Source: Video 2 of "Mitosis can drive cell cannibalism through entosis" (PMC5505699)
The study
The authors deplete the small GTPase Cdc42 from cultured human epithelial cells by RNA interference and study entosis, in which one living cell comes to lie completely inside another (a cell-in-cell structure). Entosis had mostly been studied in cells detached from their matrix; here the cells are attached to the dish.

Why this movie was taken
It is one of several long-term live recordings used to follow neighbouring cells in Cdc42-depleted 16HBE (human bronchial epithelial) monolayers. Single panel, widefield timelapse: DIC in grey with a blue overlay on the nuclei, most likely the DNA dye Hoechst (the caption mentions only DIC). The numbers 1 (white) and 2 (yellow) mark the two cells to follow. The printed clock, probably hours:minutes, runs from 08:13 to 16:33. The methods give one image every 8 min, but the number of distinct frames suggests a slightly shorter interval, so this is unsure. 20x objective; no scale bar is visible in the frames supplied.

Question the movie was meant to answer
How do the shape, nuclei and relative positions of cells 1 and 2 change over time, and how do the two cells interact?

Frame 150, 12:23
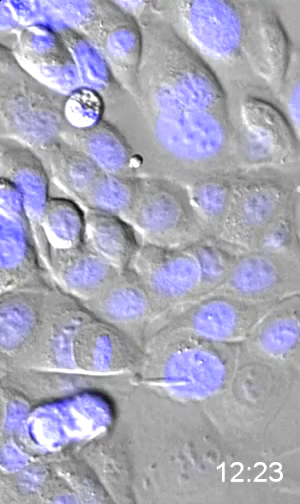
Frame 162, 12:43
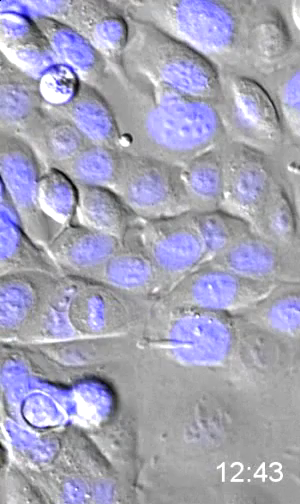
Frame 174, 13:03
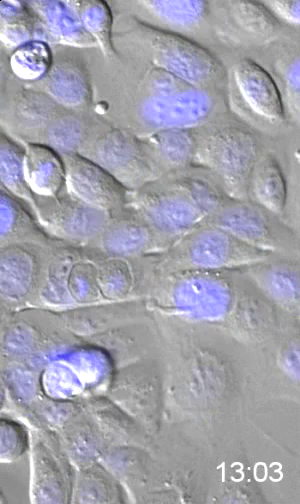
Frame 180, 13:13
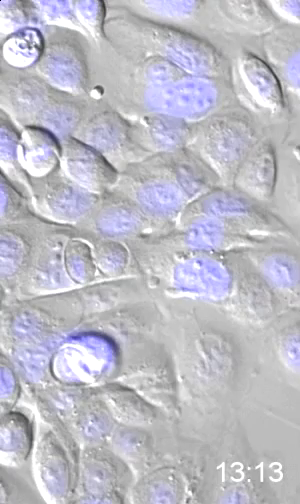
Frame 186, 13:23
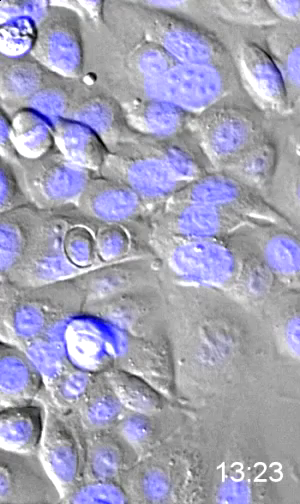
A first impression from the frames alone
The dumbbell may be one cell caught half inside a neighbour, not a failed division. The notes read the 12:13–12:43 pinching as a late abnormal division. The two lobes differ in kind: one has a crisp, thin, low-relief rim like the enclosed cell 1, the other is a tall bright sphere, and nuclear signal bridges them. The sphere then merges with the rimmed part (13:03–13:53). A waisted, wholly crisp-rimmed body follows (14:23–14:43), which becomes one smooth oval with lobed nuclear material by 15:03–15:23 among outside nuclei. Inference: an hourglass shape with one end in the sheet and one outside is what gradual entotic entry through a narrow opening would give, followed by rounding once inside. Entry would then take roughly one to two hours and follow a long, apparently failed mitosis and blebbing, a route different from cell 1's. An aborted cytokinesis with later overlap remains possible.

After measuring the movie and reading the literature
Bulky dividing cell apparently sinks into its neighbour
In one event, an unlabelled cell that stayed rounded for about three hours, then blebbed, became a two-lobed body and ended about three hours later as one oval with a two-lobed nucleus, apparently inside a neighbour; the paper already describes entry of this general kind.

What cannot be tested comes first: this widefield movie has no depth, no membrane colours and no usable early chromatin signal, and the event is a single one. That the body is inside its neighbour, is one cell, and failed to divide are inferences.

The cell below the labelled pair is already round and bright when the clip opens and stays so for three hours. It blebs violently from about 11:23, and from about 12:13 becomes a body with two unlike ends. One end carries a thin, crisp outline like that of a cell lying within the sheet; the other is tall and bright, with a long DIC shadow. Over two hours the outlined part enlarges and the saturated part shrinks, unevenly; a second relief measure does not fall until later. A waisted body, outlined all round, follows at 14:23-14:43 and becomes one oval by about 15:03. This part of the first reader's account holds.

Two of its supports do not. The 'nuclear signal' bridging the lobes cannot be trusted, because blue disappears wherever DIC is white. And a waisted, crisply outlined body that rounds up is not specific to one cell squeezing in: cell 1's two daughters give the same outline inside their host, and in Video 3 a dumbbell is plain cytokinesis. Nor is passage through a fixed neck seen: the tall lobe swings roughly 110 degrees around the outlined one between about 13:03 and 13:33, while the sheet turns only about 12 degrees (centres placed by eye). A line crossing the object at this time could be the host's opening or a border between two cells.

What favours a single cell is the end state. The oval holds a two-lobed nucleus, or two touching nuclei, with no wall between them at frames 240-252, where the same detector finds the wall between cell 1's daughters in 3 of 3 frames; at 234 it misses that wall too and tells nothing. One cell with a divided or lobed nucleus, taken into the multinucleate neighbour, is the best reading, at about 0.5; two daughters entering in turn, about 0.3. A cleft already present at 08:13-08:53 leaves open an older cell-in-cell.

The whole sequence appears in 0 of 4 other movies viewed. The paper does not describe this cell in what I read, but reports entry of dividing cells, shows part-way stages (Figs 1m, 2d, 7g) and ties mitotic arrest to entosis. Internalisation of a binucleate cell was filmed elsewhere (PMC10787830). This is one more, incompletely resolved, case of a known kind.

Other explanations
1. Two daughter cells, one entering first and the second following into the same vacuole (about 0.3). For: in Video 3 a dumbbell is two daughters; cell 1's daughters in this movie make the same waisted crisp-rimmed body and then one oval, so that shape does not prove single-cell entry; the lobes swap position; a line crosses the object at 192-204; two nuclear lobes. Against: no wall at 240-252 where cell 1's pair has one. Later fusion, or a wall lying flat to the light path, could hide it.

2. A body on or under the sheet that flattens, or a cell-in-cell already present at 08:13 (about 0.15). For: the round body already has a cleft and crescent in frames 2-26; no z data. Against: the final rim resembles that of the enclosed cell 1.

3. Display or focus artefact (about 0.05). May explain the 'nuclear bridge' at the waist, but not the rim, shape change or final two-lobed nucleus.

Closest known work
PMC5505699 (opened): nearest. Same cells and treatment; arrested or dividing cells enter neighbours, part-way stages shown. Left over: a live record of an inner cell that becomes one body with a two-lobed nucleus after long rounding.

PMC10787830 (opened, passages): Rnd3-depleted Hep3B time-lapse shows internalisation of an inner binuclear cell and a reshaped host nucleus, so a binucleate inner cell is itself not new. Differs: other cell type, 21 h after contact, no preceding mitosis in the passages read.

PMC11059358 (opened, passages): review stating that Liang et al. 2021 tied adherent entosis to prolonged metaphase of aneuploid cells. The Liang paper was not found in the search and not opened.

PMC5624876 (opened, passages): five stages of entosis in attached A431 and MCF7 cells, beginning after the cell-in-cell has formed. No failed division in the passages read.

PMC9816111 (abstract only): entosis-like events with lengthened mitosis and cytokinesis defects in Pals1 mutant brain.

Left as new: at most the order of events in one cell (long rounding, blebbing, then entry as one binucleate or lobed cell).

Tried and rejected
Reading chromatin in the tall lobes from blue excess: rejected because of saturation. The waisted rim as proof of single-cell entry: rejected, since cell 1's two daughters give the same outline. Saturated-pixel fraction as a clean entry curve: rejected as exposure-dependent, and the relief ratio does not follow it. The wall filter at 228 and 234: rejected, edge pieces at 228 and a missed visible wall in cell 1 at 234. Automatic blue-peak counting: 3-5 peaks of texture and rim, so no nuclear count taken. SIFT registration failed for lack of the function and was replaced by block matching. Lobe volumes not attempted, as height is unknown.

